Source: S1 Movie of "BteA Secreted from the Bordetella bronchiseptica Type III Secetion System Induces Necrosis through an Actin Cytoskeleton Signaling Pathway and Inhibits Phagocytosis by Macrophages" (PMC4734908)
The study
B. bronchiseptica is a bacterium that infects the airways of mammals and injects proteins, BteA among them, into host cells through a needle-like type III secretion system. The authors infect cultured mammalian cells with bacteria that have or lack BteA and study what BteA does to the host cell.

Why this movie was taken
It is the wild-type infection (label WT) in a live-imaging series; companion movies show a strain lacking BteA and an uninfected cell. The cells are L2, a rat lung epithelial line, transfected with a plasmid encoding EGFP (shown in grey) so that cell shape can be seen. The bacteria carry no stated fluorescent label. They were added to the medium at 1000 per cell, without centrifugation. Single panel, spinning-disk confocal, 37°C and 5% CO2. One image per minute; the printed clock gives minutes after infection, from 5 to 147 min. Playback is 180 times real time. Scale bar 10 µm.

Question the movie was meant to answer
Does the shape of an L2 cell change during infection with wild-type bacteria, and if so, how and when?

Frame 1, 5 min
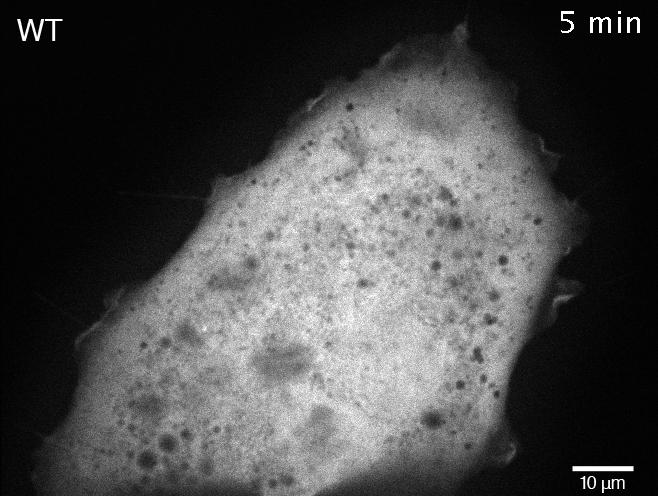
The system is one L2 lung epithelial cell at the start of its encounter with *B. bronchiseptica*. The cell's spread shape is a balance: actin polymerization pushes the margin outward, integrin adhesions anchor it, and actomyosin tension and the membrane pull it back. From other work, the bacteria must attach and assemble their needle before BteA can reach the cytosol, so the movie asks whether, and when, injection upsets this balance. With no centrifugation, bacteria must reach the cell on their own. They are unlabelled and cannot be seen here, so contact cannot be timed.

At 5 min the cell looks healthy, flat and well attached, about 100 µm along its visible length and running out of the field. Its margin is active: small ruffles fold up along both flanks, and fine fibres, either filopodia or retraction fibres, reach onto the substrate. EGFP fills the cytosol evenly, so the plasma membrane is probably intact. The many small round voids are organelles that exclude EGFP, probably endosomes, lysosomes or lipid droplets. Free EGFP also enters the nucleus, probably the smoother, vesicle-poor central region. The broader, soft-edged dim patches lie scattered from tip to base, mostly outside that region, so they are unlikely to be nucleoli and are probably thin places in the cell. This serves as the baseline; no BteA effect is evident yet.

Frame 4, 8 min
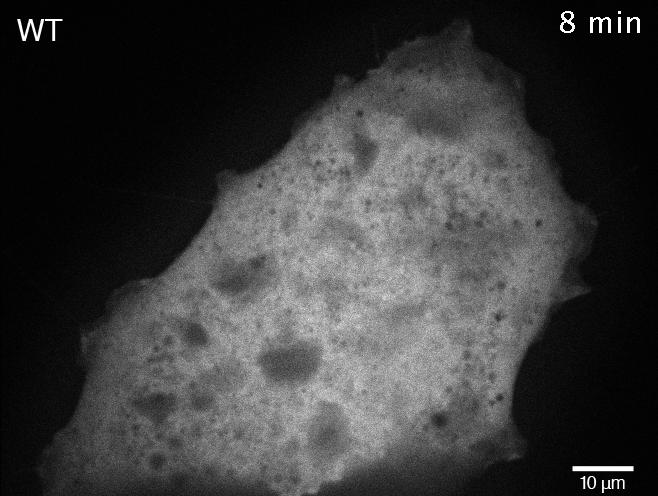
The L2 cell keeps its spread shape at 8 min, so adhesion and protrusion still balance contraction, and no BteA effect is visible. The same corners stay anchored, the concave edges between them have not pulled in, and small thin lamellae still project from both flanks, as expected from ordinary actin turnover. The lower EGFP signal does not indicate leakage or membrane damage: the focal plane has dropped toward the substrate, where the cell is thinner and holds fewer of the round organelles.

The large dim patches sharpen near the substrate and fade higher in the cell, so they are probably places where the ventral membrane arches off the substrate, leaving little cytosol in the plane. They were already present at 5 min, so nothing ties them to infection.

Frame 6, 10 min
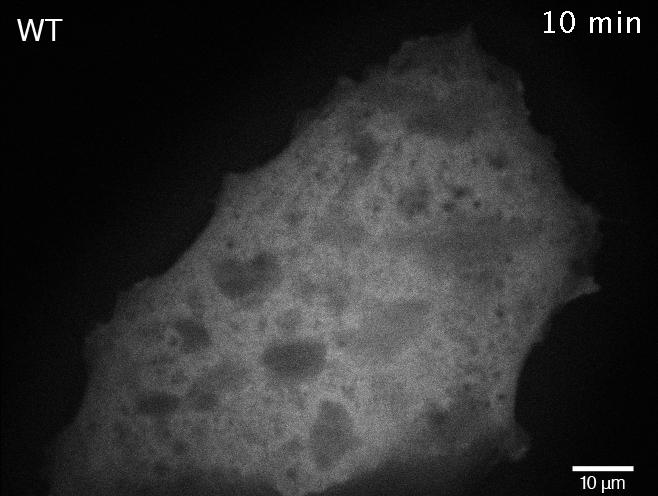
The L2 cell is still holding its spread, anchored shape at 10 min, so any BteA delivered so far has not visibly upset the balance between adhesion, protrusion and contraction. The corners stay attached and the concave edges between them have not pulled in. The slight sideways offset is shared by the margin and the internal patches, so it is drift rather than migration. The pointed corner on one flank reaches perhaps 1 µm further, within ordinary actin-driven edge turnover.

EGFP dims steadily across the cell while many small organelles drop out of view and several broad dim patches become clearer, some looking larger. This fits a focal plane still sinking toward the substrate and supports reading the patches as arches of the ventral membrane, although some real remodelling of those arches cannot be excluded. Bleaching may add to the dimming. Leakage through a damaged membrane is not ruled out by brightness alone, but nothing else here suggests it, as the cell neither swells nor shrinks.

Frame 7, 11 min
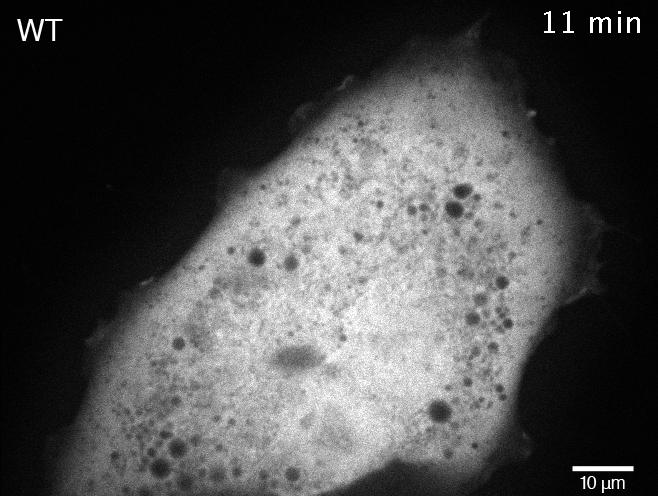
The L2 cell keeps its overall shape between 10 and 11 min, apart from a shallow notch now clear in its lower margin. The optical section has moved up into the thicker cell body, so there is still no visible BteA effect. EGFP brightens everywhere at once, far faster than new protein could accumulate, while the thin margin dims into a faint skirt around a sharper cell body. That skirt still reaches the same anchored corners on the flanks, so there the inward shift of the bright edge shows the cell's sloping sides rather than retraction. The lower notch is different: it is deeper than in the similarly high section at 7 min, so a small stretch of that edge has probably begun to draw in.

The large round voids, up to about 3-4 µm across, are organelles that exclude EGFP. They need not be new: the pair near the right flank sits where small dark spots lay in the deeper section. Most broad dim patches fade at this height and the most persistent one narrows, as expected of arches in the ventral membrane. The recovered signal makes leakage or bleaching an unlikely main cause of the earlier dimming.

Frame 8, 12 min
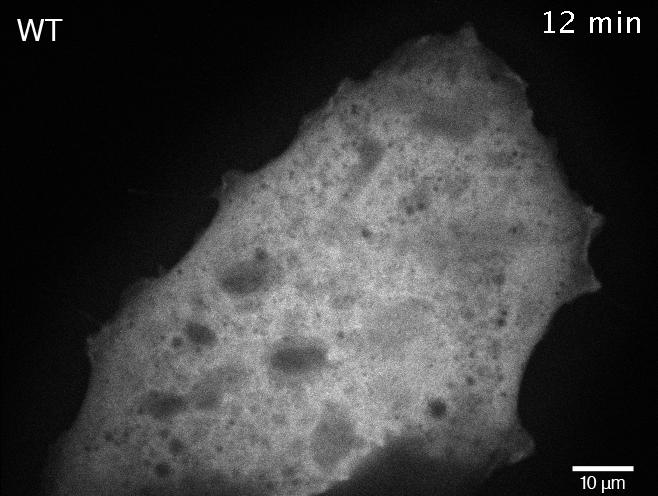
The L2 cell still holds its spread, anchored shape at 12 min, with no visible BteA effect: adhesion and protrusion continue to balance contraction almost everywhere. The optical section has dropped back toward the substrate, so the faint skirt of a minute ago is again a crisp, thin margin reaching the same corners on both flanks. The edges between corners bow inward, as expected where actomyosin and membrane tension pull on a margin held at discrete adhesions. Faint fibres still reach onto the substrate from one flank.

The broad dim patches return at their former sites as EGFP dims and most large round organelles leave the plane. This reversal within a minute supports ventral membrane arches rather than new vacuoles, and argues against EGFP leakage. The persistent central patch widens at this depth, as an arch should toward its base. The exception is the lower margin, where the notch is now deeper by about 2 µm than in the similar section at 10 min and has a crisp rim. Because it shows in both the high and the low section, it is probably a small true retraction, where a few adhesions gave way, rather than only a lifted underside.

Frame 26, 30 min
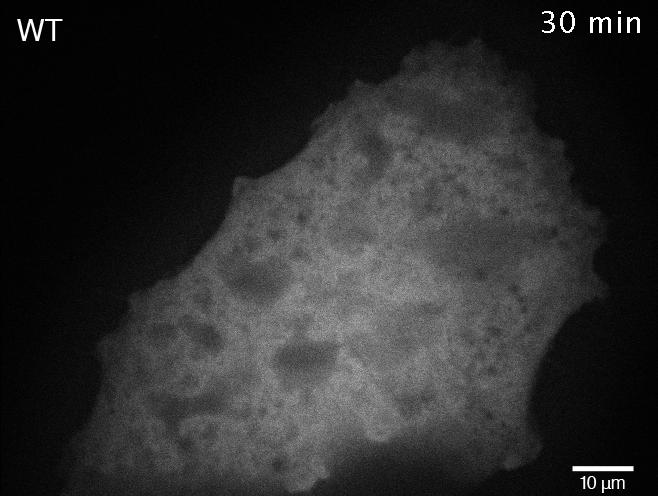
The L2 cell keeps its overall spread through 30 min, but its lower edge remodels locally. Between 22 and 23 min the dim patch beside the notch opens into it, as if the thin cytoplasm between them gave way and the freed edge recoiled into a bright, thickened lip. By 30 min cytosol again fills most of the former patch. This probably reflects local loss of adhesion followed by actin-driven re-advance. Whether BteA contributed cannot be told, because ordinary edge turnover could do the same and bacteria remain unseen.

Elsewhere the corners stay anchored and the edges between them stay concave, apart from a small shared drift. The tip looks more ragged and perhaps 1-2 µm shorter, but the section is low and dim there, so this is not yet retraction. EGFP brightened by about two-fifths between 15 and 16 min and then faded steadily as organelles left the plane and the broad patches returned, consistent mainly with focal changes, perhaps plus bleaching.

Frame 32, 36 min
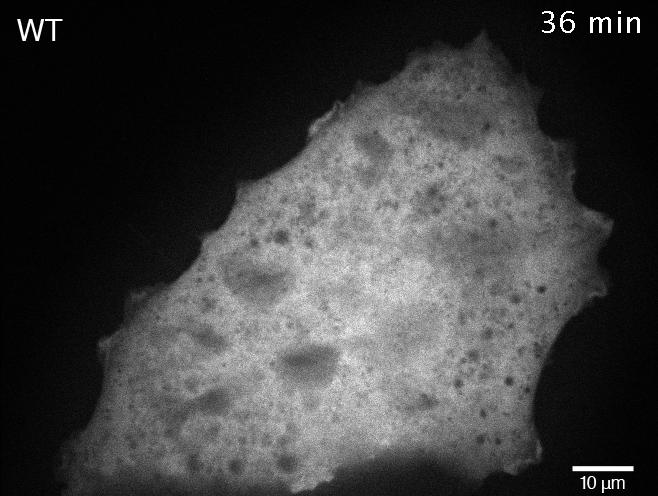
The L2 cell keeps its spread, anchored shape through 36 min, with no sustained retraction and no visible BteA effect. Its margin remains active: small folds brighten on both flanks, most clearly near the tip, where the edge appears to curl into a ruffle by 36 min. Such folds fit ongoing actin-driven protrusion, with thin lamellae lifting off the substrate. Between two corners of the opposite flank, a small point now interrupts the smooth concave edge, perhaps a new adhesion site. The tip is again sharp and fully extended, so its earlier apparent shortening was not lasting retraction.

EGFP brightens mainly after 34 min, as round organelles sharpen throughout the cytoplasm and the broad patches fade or narrow. A rising focal plane explains all three better than new protein or sudden vacuolation, since the 11 min section showed similar organelles. The lower notch looks shallower and its bright lip has blended in, probably through partial re-advance, though the higher section may exaggerate this.

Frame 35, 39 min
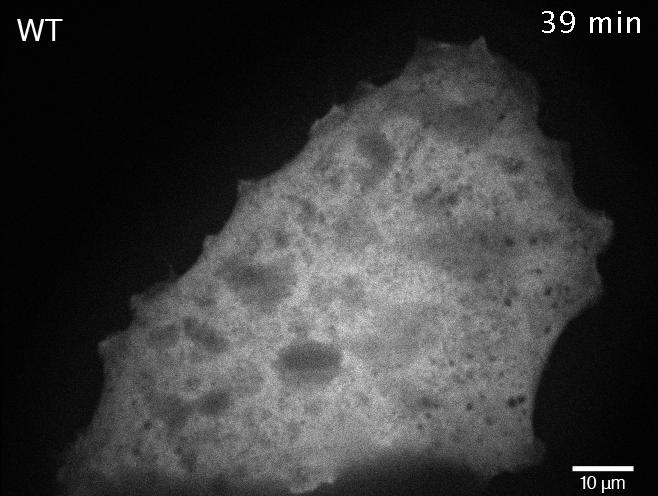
The L2 cell is still spread and anchored at 39 min, with local edge remodelling but no net retraction and so no visible BteA effect. The clearest change is at the tip, where the shoulder beside the leading point has pushed out roughly 2 µm, leaving two corners joined by a thin, slightly concave lamella. This probably reflects actin-driven protrusion between adhesions. A fold along this edge brightened at 37 min, so it was already active before the new outline was clear. On the opposite flank, the two neighbouring corners have become blunter, within normal edge turnover. The small point noted at 36 min persists, which strengthens its reading as an adhesion site.

The bright folds of 36 min have flattened or left the plane. EGFP dims while many round organelles disappear and the broad patches darken, the central one widening into an oval. This again fits a section sinking into ventral arches rather than leakage or new vacuoles, though slight arch reshaping is possible.

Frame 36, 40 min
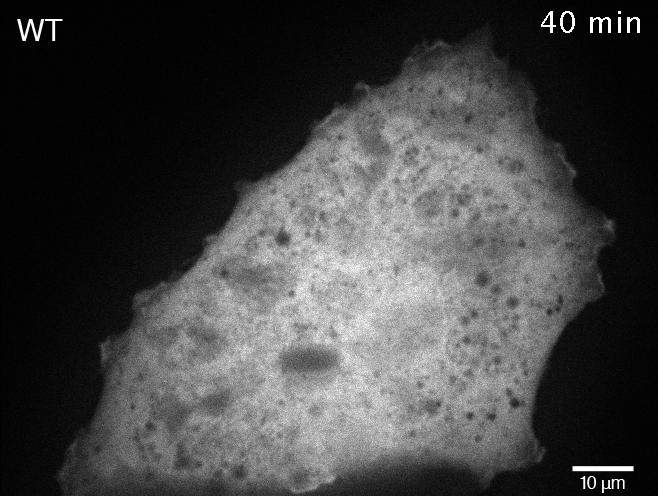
The L2 cell stays spread and anchored at 40 min, with no net retraction and no visible BteA effect. Most of the one-minute change comes from the optical section rising into the thicker cell body: EGFP brightens throughout, round organelles sharpen across the cytoplasm, the broad patches fade and the central oval narrows, as a ventral arch should higher up. The many small voids are therefore not evidence of sudden vacuolation, and the largest, about 2-3 µm across, probably also came into the plane, though organelles can move this far in a minute.

The margin is still active. Short bright rims appear at corners on both flanks and along the tip's shoulder, probably ruffles or upturned lamellae that stand high enough to be caught in this section. The leading point of the tip reaches perhaps 1 µm further as a faint, thin lamella. This fits continued actin-driven protrusion, although such a small advance is within ordinary edge turnover.

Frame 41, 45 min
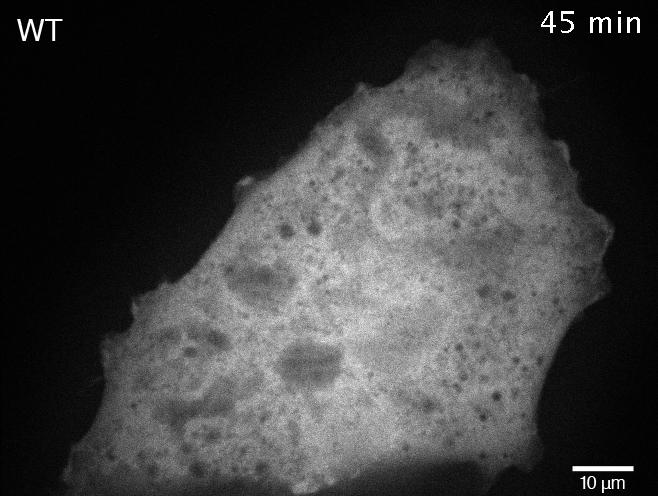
The L2 cell is still spread and anchored at 45 min, redistributing its margin without net retraction, so no BteA effect is visible. The tip's leading point persists to 43 min, then gives way to a broad, rounded front as the adjoining flank fills out by perhaps 1-2 µm. This probably reflects local withdrawal beside actin-driven advance, as in ordinary edge turnover. On the same flank, the notch between the two neighbouring corners becomes shallower as thin lamella spans it. Opposite, the small point noted at 36 min flattens into the edge by 42-43 min, so any adhesion it marked was short-lived. About 10 µm closer to the tip, a long-standing corner curls into a bright knob at 43 min, loses it at 44 min and regains it at 45 min, as a folding ruffle would.

The central oval broadens from 43 min, and the patch nearer the flank also enlarges. EGFP dims modestly, so a lower section through ventral arches explains part of this. Yet many round organelles stay in the plane and the oval's core becomes less dark, so slight reshaping of the arch is possible.

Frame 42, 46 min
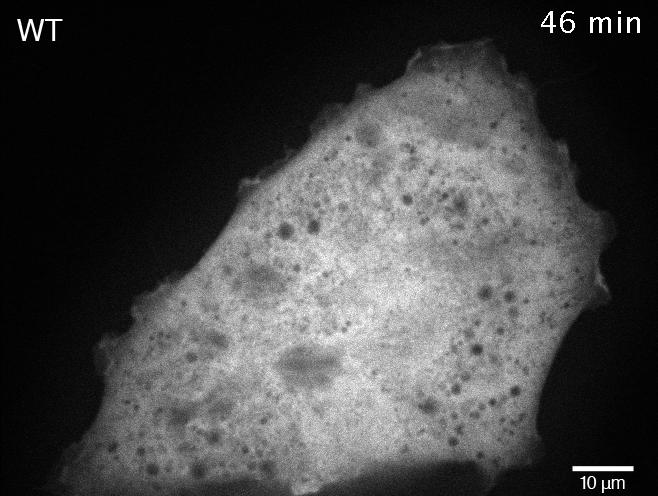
The L2 cell remains spread and anchored at 46 min, with no net retraction and no visible BteA effect. The optical section has risen into the thicker cell body: EGFP brightens throughout, the thin margin dims to a faint skirt that still reaches the same corners, and round organelles sharpen. The two larger voids inside the upper flank and the pair nearer the opposite flank keep their positions, so they are existing organelles cut nearer their widest level, not new vacuoles.

The margin stays active. Thin bright rims at the tip's front and at one corner of the opposite flank probably mark ruffles tall enough to reach this section. Faint lamella between the tip and the small knob may have advanced by 1-2 µm, which would fit actin-driven protrusion.

The broad patches soften, as ventral arches should higher up. The central oval, however, stays almost as wide as at 45 min, leaving slight real arch reshaping possible.

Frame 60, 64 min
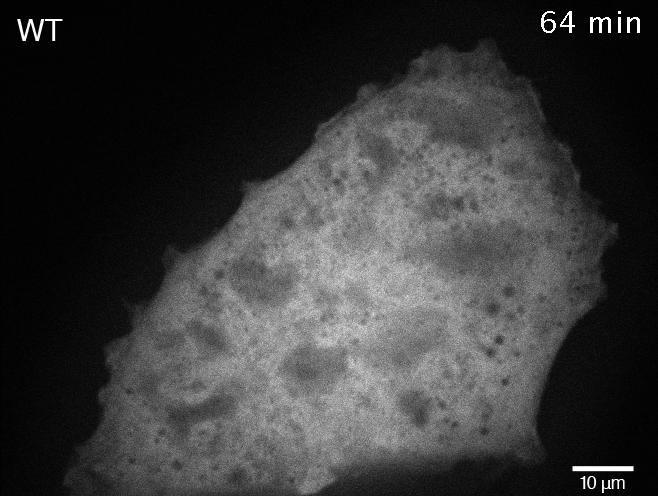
The L2 cell is still spread and anchored at 64 min, an hour into infection, with no net retraction. Its margin reorganizes locally: a new corner forms midway along the upper flank by 52 min and persists, scalloping the edge, probably where actin-driven protrusion gained a new adhesion. The tip's rounded front becomes jagged, and the bright ruffle rim on the opposite flank is lost. Along the lower edge, cytosol fills one end of the notch while the other end blurs and draws back by perhaps 1-2 µm, so gain and loss roughly balance.

Several broad ventral patches become wider and darker toward 64 min, including one beside the central oval that was faint before. A sinking section explains most of this and of the dimming, perhaps with bleaching: the patches together cover about 14% of the inner cell, much as they did at 13-39 min in equally dim sections. The patch near one flank has deepened more than its neighbours, so some arches may be reshaping individually, but there is no overall loosening from the substrate and no visible BteA effect yet.

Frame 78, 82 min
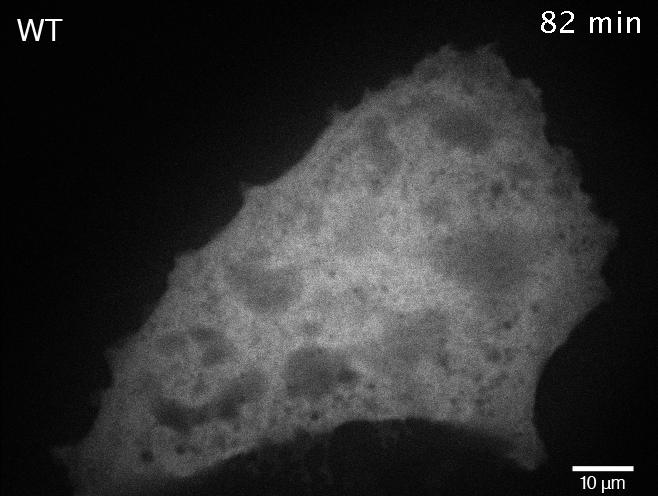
The L2 cell makes its first large, sustained retraction. The lower margin holds until 77 min. By 79 min the notch and the cytoplasm beside it have drawn back as much as 7 µm, and the edge creeps on to a total of about 7-10 µm by 81 min, leaving one smooth concave edge that barely moves by 82 min. This fast recoil and quick arrest suggest that adhesions under the edge failed and actomyosin and membrane tension pulled it inward, until the surviving anchorages at either end bore the load. Faint strands in the vacated area are probably retraction fibres or membrane left on the substrate, and small organelles now lie close behind the new edge.

The tip and the corner beside the retracted edge stay anchored, while the opposite flank only smooths slightly, so the cell has not rounded up. It keeps its EGFP, so there is no sign of lysis. Two ventral patches near the retracted side darken and widen, perhaps through further loosening. BteA could be weakening adhesion or raising tension, but one spontaneous detachment could look the same.

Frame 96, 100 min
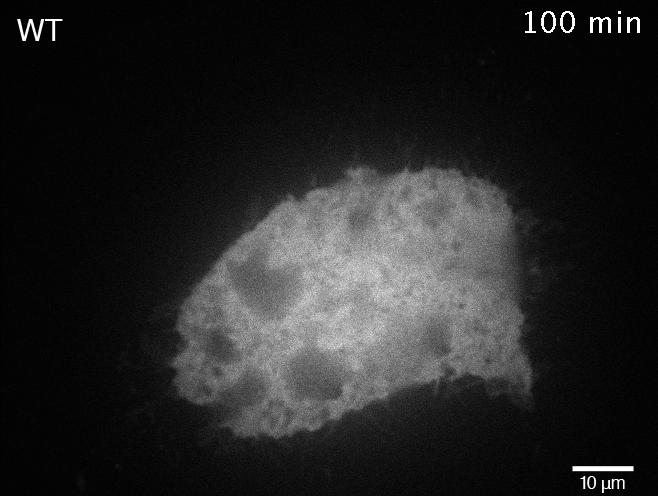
The L2 cell's retraction spreads to nearly its whole margin. The outline barely moves until 85 min. By 88 min the tip and lower-left end have each drawn in by 5-7 µm and most flank corners are lost. The tip's retreat then quickens, fastest near 90-91 min, before slowing, while the left end pauses until about 94 min and gives way again late. By 100 min both ends have moved roughly 20 µm and over two-fifths of the area visible at 82 min is gone. Fine radiating fibres outside the new edge are probably retraction fibres still tied to old adhesions, so the cell is being pulled in while attachments fail.

Ventral patches darken and widen abruptly at 85-86 min, from about 15% to 26% of the inner cell, before much of the collapse. The tip patch opens to the margin at 90-91 min, just when that end jumps inward, and the large flank patch shrinks as that edge withdraws, which suggests poorly attached regions yield first. EGFP is retained and brightens, as expected of a thickening cell, with focus contributing, so no lysis is evident.

Retraction on several sides makes one isolated spontaneous detachment unlikely. BteA could be weakening adhesion or raising contractility, but attributing this to BteA needs the companion movies.

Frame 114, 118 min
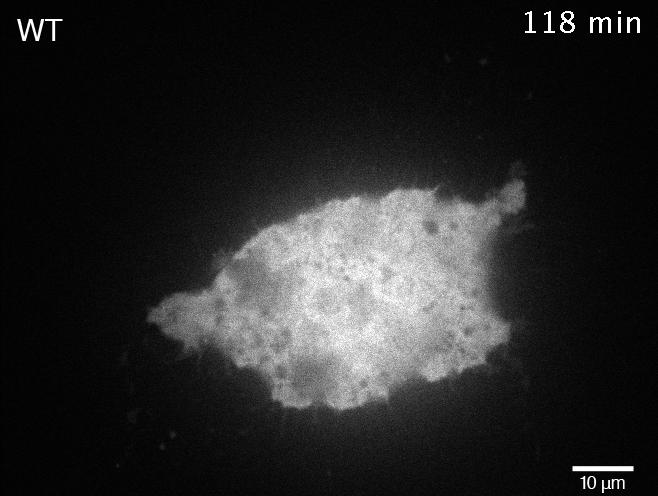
The L2 cell keeps shrinking, but retraction now competes with bursts of re-extension. The left end draws in another 8-9 µm by 106 min and then stalls, taking two small ventral patches with it. Meanwhile thin lamella spreads from the upper right, and the lower-right corner lengthens into a narrow tail by about 10 µm. The lamella has withdrawn by 109 min and the tail by 112 min. The tail's tip moved outward first, so it was not merely left behind at an old adhesion.

Between 115 and 118 min, the left end sends out an organelle-containing lobe of roughly 12 µm, and the upper-right corner a smaller knobbed one. The left lobe extends into an area still crossed by retraction fibres. Actin-driven re-spreading is likely, though pressure-driven blebbing could contribute.

The compact body covers perhaps a fifth less area, and its EGFP brightens, as expected of thickening, with no sign of lysis. BteA may therefore destabilize the balance between adhesion and contraction without abolishing protrusion, though this movie cannot isolate its role.

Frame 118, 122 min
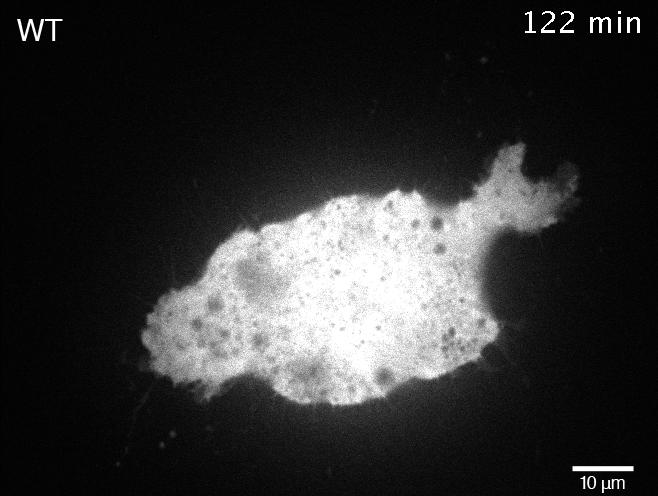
The L2 cell re-extends from both ends, so protrusion outpaces retraction there for now. The left lobe broadens rather than lengthens, from about 10 to 18 µm across: thin, ragged lamella spreads from its lower side at 119 min, then thickens as round organelles appear throughout the lobe by 121 min. At the upper-right corner, the small process frays into a thin frill, then forks and reaches roughly 9 µm further outward by 122 min, mostly after 119 min. A ragged sheet that leads before cytoplasm fills it favours actin-driven lamella over blebbing, weakening the pressure-driven alternative at 118 min.

Withdrawal continues elsewhere: the lower-right corner recedes about 2 µm, leaving fibres outside it, and the flank between the right-hand corners stays deeply concave, so the cell remains unstable rather than recovered.

EGFP brightens and organelles sharpen while the two main ventral patches narrow, mainly as the section rises, so this is not evidence of vacuolation. The cytosol is retained, without visible lysis. BteA's contribution remains unproven.

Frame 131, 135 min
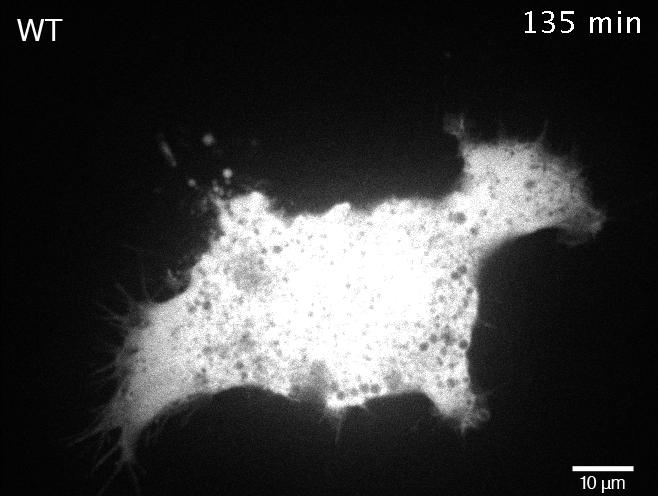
The L2 cell changes from a compact oval into a four-armed shape, so protrusion outweighs withdrawal overall, though not at every site. The left lobe advances about 5 µm by 126 min, then sends a tapered arm some 10 µm downward, mostly after 131 min. The upper-right fork fills into a broad fan. A new lower-right arm forms by 131 min while the old corner recedes into the flank. Edges between arms bow inward, as expected when tension pulls on a margin held at discrete adhesions.

The upper-left process is less stable. It starts as a spike by 126 min and grows to about 10 µm by 133 min, then loses its outer part between 134 and 135 min, leaving EGFP-bearing beads and fragments outside. These are probably pieces torn off during rapid retraction. Fibres bristling from the left arm reach beyond its 133 min edge, suggesting filopodia or briefly spread lamella.

The body keeps its EGFP, so lysis is not evident. Actin-driven motility clearly persists; BteA's contribution remains unproven.

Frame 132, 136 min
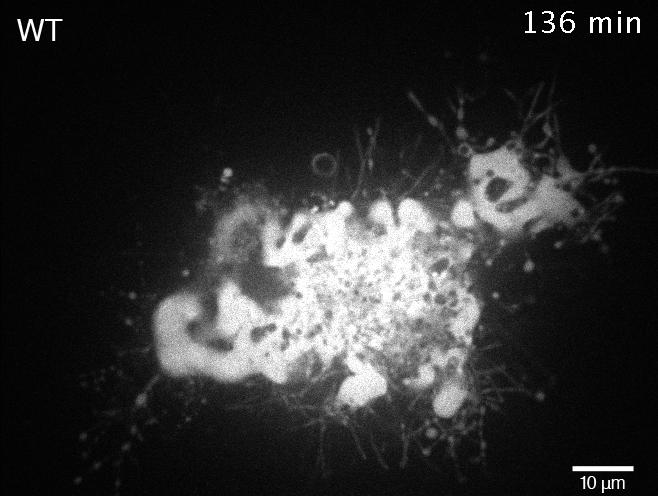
The L2 cell collapses within one minute, by far its fastest and most global change. The left arm recoils roughly 7-10 µm, the lower-right arm collapses, and the upper-right fan breaks into lobes joined to the body only by a dim neck in this plane. Beaded fibres radiate from nearly every side, probably retraction fibres whose membrane tubes pearl as tension changes. Some extend beyond the 135 min margin, so either a lower section reveals them or lamella spread briefly between frames.

Smooth, bright lobes largely free of organelles now replace much of the ragged lamella. They fit blebs, with pressure driving cytosol into membrane detached from the cortex, so the balance has shifted from actin-driven spreading to adhesion and cortical failure. The dim gaps between them are probably spaces or lifted underside.

EGFP stays bright in the lobes, arguing against complete lysis, though partial leakage cannot be excluded. BteA is cytotoxic in other work, but this movie alone cannot assign the collapse to it.

